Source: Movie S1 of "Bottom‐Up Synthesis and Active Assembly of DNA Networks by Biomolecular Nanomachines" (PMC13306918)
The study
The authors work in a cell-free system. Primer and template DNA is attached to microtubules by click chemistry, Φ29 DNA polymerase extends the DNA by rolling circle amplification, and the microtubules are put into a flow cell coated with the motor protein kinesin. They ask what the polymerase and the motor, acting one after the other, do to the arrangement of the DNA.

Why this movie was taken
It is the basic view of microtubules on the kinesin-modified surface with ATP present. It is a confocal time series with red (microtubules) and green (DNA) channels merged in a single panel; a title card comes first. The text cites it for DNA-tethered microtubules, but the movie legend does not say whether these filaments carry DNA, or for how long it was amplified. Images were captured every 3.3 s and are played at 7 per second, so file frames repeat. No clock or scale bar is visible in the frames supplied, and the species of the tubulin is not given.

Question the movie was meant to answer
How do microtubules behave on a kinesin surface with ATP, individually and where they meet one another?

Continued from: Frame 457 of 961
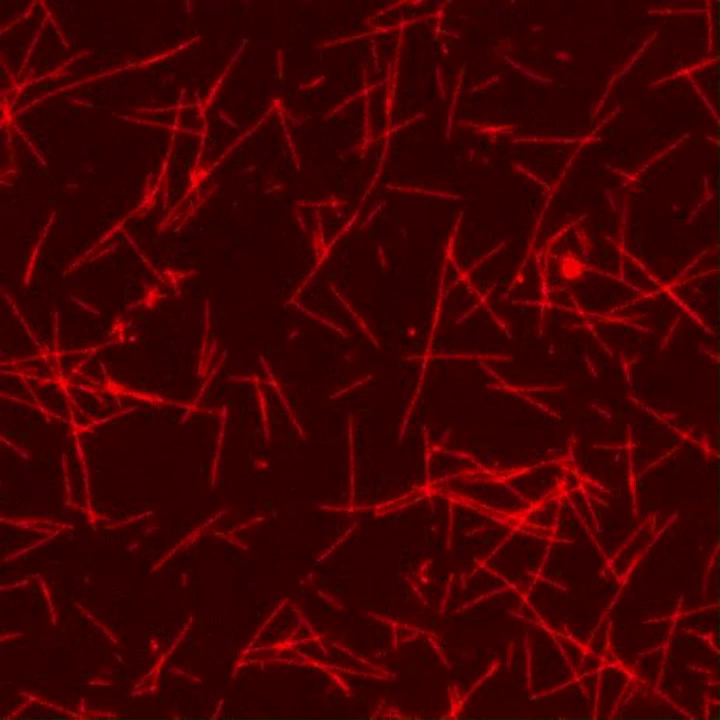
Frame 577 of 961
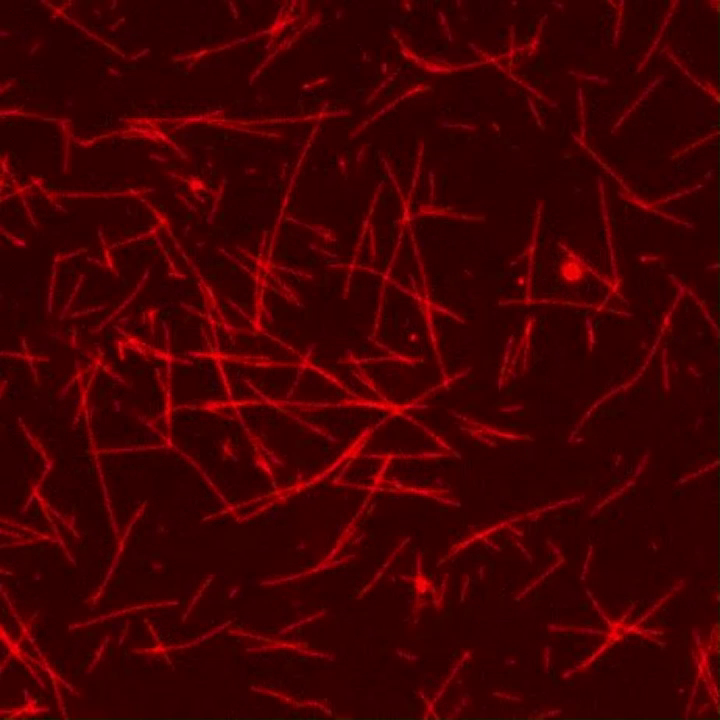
Kinesin keeps renewing the microtubule pattern without building lasting order. Over about 92 s, enough for roughly 50 µm of travel, filaments are largely rearranged every 15 s or so. Short isolated filaments followed from image to image hold about 0.57 µm/s, essentially the starting pace, so ATP and active motors still suffice about five minutes into the recording. The total filament length on the surface dips and then recovers, which fits uneven traffic rather than large net detachment.

The mixed crowd right of lower centre is gone within about 15 s. Later, an oblique sheaf gathers beside the aggregate and breaks up within about 20 s, and another near-parallel group glides from the upper left toward the centre for a similar time, loosening as it goes. A broader web now spans the centre-left, with a curved, bright bundle feeding a star-like crossing. It could reflect local alignment along shared tracks or overlapping traffic; its stability is untested.

The aggregate, small spots and several crumpled pieces remain fixed throughout, including one near lower centre that filaments now surround. This strengthens the case for inactive attachment of those few objects, while moving filaments still pass. DNA signal is still not evident.

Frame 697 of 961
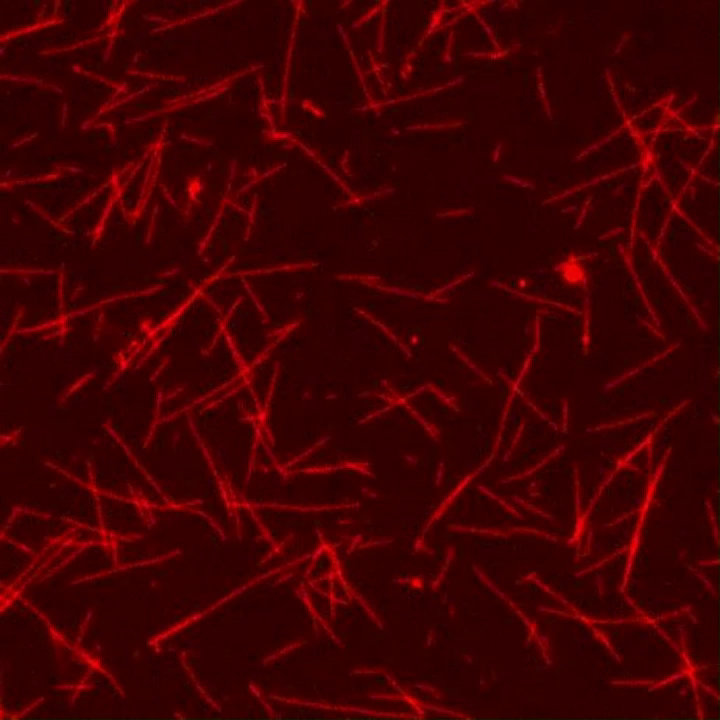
Kinesin dismantles the broad centre-left web within about 30 s, so its bright bundle and star-like crossing were brief local order. The visible filament length then falls by about a fifth and mostly recovers, which fits traffic leaving and entering rather than net detachment. A crowd near the bottom forms and clears within about 25 s.

Two near-parallel sheaves last longer. One slides continuously from upper centre toward the lower left for just over 50 s, its members staying side by side until they reach the fixed fragments. A second travels the same way below it for about 45 s, then thins to mainly one long filament. Isolated filaments keep about 0.57 µm/s, so ATP still suffices. Their speeds differ by only about a tenth, so filaments sharing a polarity would drift apart by just a few micrometres in that time; equal speed alone could preserve the first sheaf. Weak DNA links are not excluded, but DNA signal is still not evident.

A row of small pieces at left remains fixed as the crowd clears and the sheaf passes over it, strengthening the case for inactive attachment. Global headings remain mixed.

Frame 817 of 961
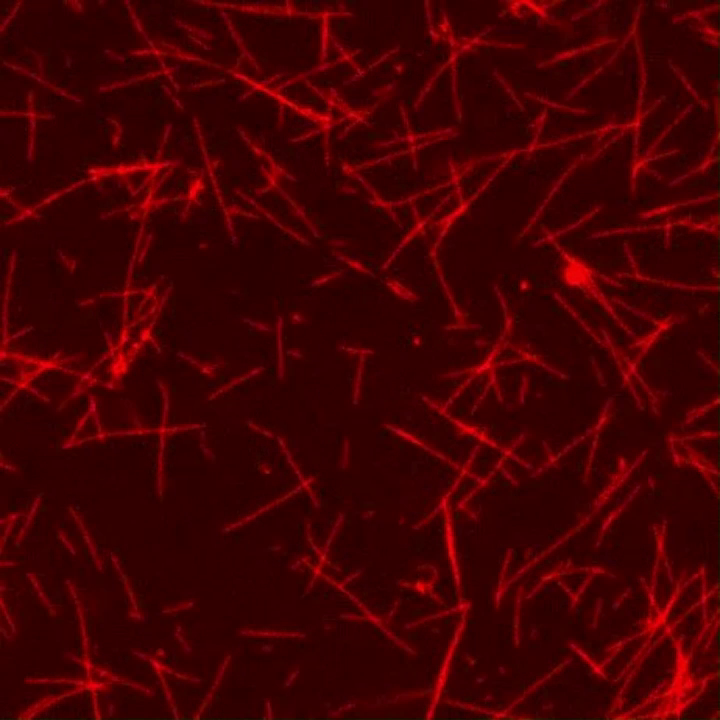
Kinesin redistributes the microtubules without organising them: over about 92 s, the lower left thins to scattered filaments while a dense, mixed-angle crowd builds in the lower-right corner. The overall amount of filament holds or rises slightly, so uneven traffic explains the sparse patch better than broad detachment. Isolated filaments still glide at about 0.57 µm/s roughly eight minutes in, so ATP and active motors remain sufficient.

The fixed fragments at left break up the sheaf only in part. Some members splay over them, but a compact bundle emerges on the far side, turns downward and stays together for about 20 s more before running into a crowd, so part of this group has held together for about 85 s.

The fragments also act as obstacles. A filament arriving from the right curls around them into a tight loop for about 15 to 20 s before the loop clears, and later a group gliding up from the lower left piles up there for about 10 s, then passes on. Snagging on attached pieces, with motors still pushing, would explain both. A bright, near-vertical bundle at lower right lasts about 30 s. The corner crowd is only the newest gathering, so its stability is untested.

The aggregate holds its place while different filaments meet it, now apparently radiating toward the lower right; overlap or brief sticking could explain this. DNA signal is still not evident.

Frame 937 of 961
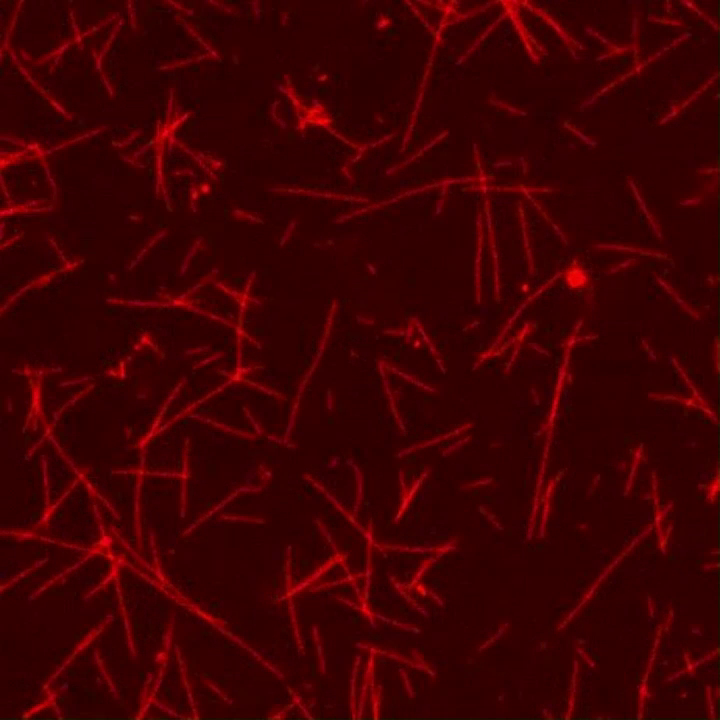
Kinesin keeps turning over the microtubule pattern to near the end of the recording, but one bundle stays together unusually long. The lower-right corner crowd is gone within about 30 s. Beside it, the bright, nearly upright bundle first spreads, and then several near-parallel filaments draw into a narrow, slightly curved bundle. It glides upward past the aggregate for about 50 s, its tail covering roughly 20 µm in 36 s (0.57 µm/s). It brightens beside the aggregate as other filaments meet it, then splays apart within about 10 s. Shared polarity and equal speed could hold it together that long; weak DNA links are not excluded, but DNA signal is still not evident.

Traffic also refills the lower left, where a long oblique track occupies much the same line for at least 15 s and now meets a star-like crossing. That could be filaments following one another or partial alignment.

Different filaments meet the fixed aggregate and leave, which argues against its earlier radiating group being firmly stuck. The crumpled pieces at left also hold their place. At upper centre, small curls now gather around a piece that was already fixed there for some minutes, so snagging and buckling could explain the knot.

Continued gliding almost ten minutes in implies that ATP and active motors remain sufficient. Global order has not emerged.

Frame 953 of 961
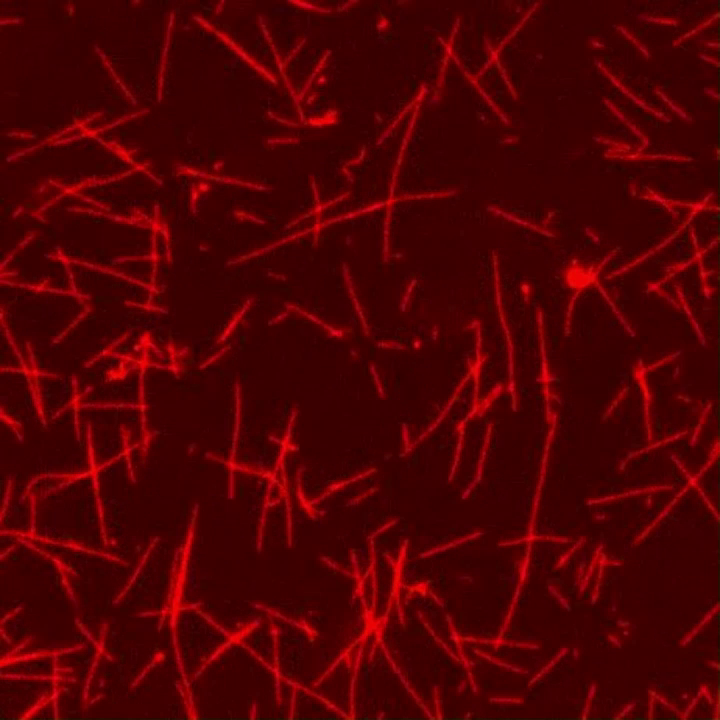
Kinesin now gives the clearest case of a tip caught on an obstacle. Left of lower centre, a microtubule's straight tail keeps advancing while its front curls at a small piece that has stayed fixed there for minutes, the site of an earlier tight U. Over about 12 s the shaft bends into an S and winds into a loop about 2 µm across, where other filaments cross. Motors behind the tip probably supply the compression. By the end only a remnant of the loop is left, and a straight filament projects from it toward the upper left, possibly the same tip now free.

Unobstructed filaments keep their pace. The long curved one at upper centre slides about 8 µm toward the lower left, its shaft following the bend, and the long steep one below the aggregate descends about 7 µm, both near 0.6 µm/s. Filaments and background all brighten together between two images, an imaging change and not bundling.

The lower-left star is gone within about 8 s, and a filament along its oblique track draws its tail away to the lower right, so following traffic fits better than bonding. The upper-centre knot loses its curls, but a compact bright piece stays. New steep bundles gather near the bottom, their stability untested. DNA signal is still not evident.

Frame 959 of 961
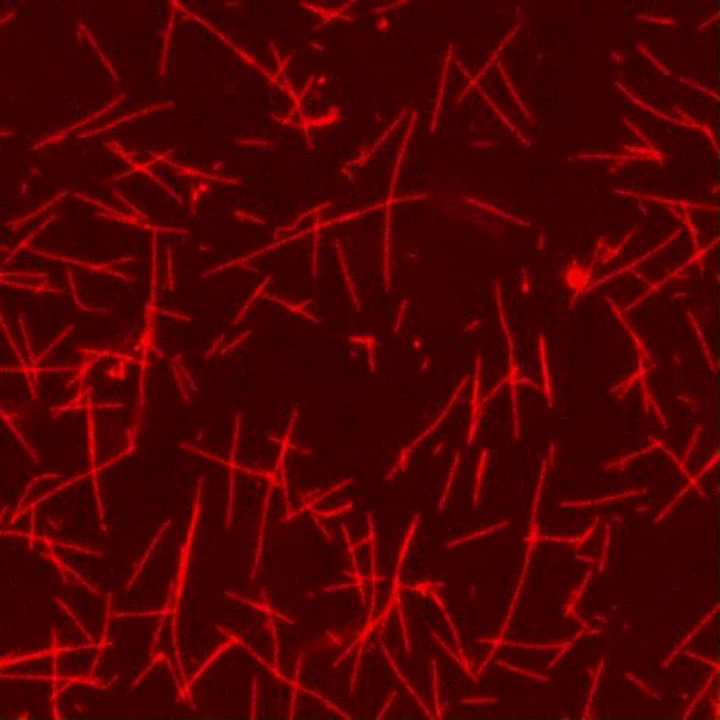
Kinesin still slides the microtubules in all directions during this last step, one 3.3 s image: the long curved filament at upper centre and the long steep one below the aggregate each advance about 2 µm, near 0.6 µm/s. ATP and active motors therefore remain sufficient after about ten minutes.

The tight loop left of lower centre is gone. The near-horizontal filament that led out of it is now straight, about 7 µm long like the one that came in from the lower left, and its far end gains about 1.8 µm toward the upper left. It is probably the same microtubule: its tip was turned around the small fixed piece, and motors then drew the shaft through the bend. If so, the obstacle held the tip only briefly and sent the filament off on a nearly reversed heading, although crossings at the site leave some doubt about its identity.

Near the bottom, a side-by-side pair slides apart, one member upward and the other apparently downward, so closeness again did not mean shared polarity or firm bonding. The nearby star loosens too. Filaments leave the aggregate as another meets it. Order stays local and often brief, and with no DNA signal evident, this says little about what DNA would change.

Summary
Surface-bound kinesin spends ATP to push against microtubules, so the filaments glide lengthwise. If this is plus-end-directed kinesin, their minus ends lead. From the first surface image (frame 183, about 0 min), microtubules pointed in all directions. Isolated filaments moved at 0.57 ± 0.06 µm/s, from 0.58 early to 0.57 at the end (frame 959, about 10 min), so ATP and motors did not run short. Visible filament length rose and fell, ending about a quarter below the first image, so some net loss is possible. Shafts followed the path taken by their tips, as expected if motors behind the tip hold the filament to its track. Most crowds, stars and bundles dissolved within 4 to 30 s, but some near-parallel groups travelled together far longer: about 50 s (frames 843–911), and part of one about 85 s (frames 629–739). Some filaments briefly hooked, buckled or looped, probably where part of the shaft snagged, and several recovered. A large aggregate and a few crumpled pieces stayed in place apart from a slow drift of about 1.3 µm. Global order never emerged: a weak common axis in the first minute faded, and local alignment did not grow.

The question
The movie answers clearly for single filaments: they glide along their own axes at a steady pace. Where they meet, it answers partly. The steep encounters followed mostly ended in crossing without a turn (frames 203, 243, 329). Occasionally a filament bent onto an occupied track (frame 285). Filaments with the same heading could travel side by side for tens of seconds (frames 457, 697, 903), while mixed gatherings came apart (frames 307, 393) and adjacent filaments could move in opposite directions (frames 363, 959), so closeness did not mean bonding. I did not count outcomes by angle, and contact itself falls between images. The DNA channel here lacks even the background haze that the study's companion movies show, so its darkness does not prove that DNA is absent, and the movie cannot show what DNA does.

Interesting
First, the crossing filaments followed did not visibly slow, even in crowds. Motors elsewhere along the shaft may carry a tip over its neighbour. I am fairly confident of the crossings, less of the mechanism. Lowering kinesin density should increase deflection or stalling; interference or TIRF imaging could show whether tips lift.

Second, near-parallel groups held together for up to about 85 s and then splayed, one of them partly over fixed fragments. Speeds differ by only about a tenth, so shared polarity could be enough, with no links. Polarity-marked filaments, and the same assay with and without DNA, would separate equal speed from weak bonding.

Third, crumpled pieces stayed fixed for minutes while neighbours passed, and tight curls formed on some of them (frames 299, 743–765, 945). At the end one filament apparently looped around such a piece and left on a nearly reversed heading. The pieces could be fragments or damaged tubulin held by inactive motors. Their immobility is clear and the link to snagging is moderately supported, but crossings can mimic curls. Mapping every buckling event against their positions, adding inactive kinesin, and better-blocked surfaces would test it.

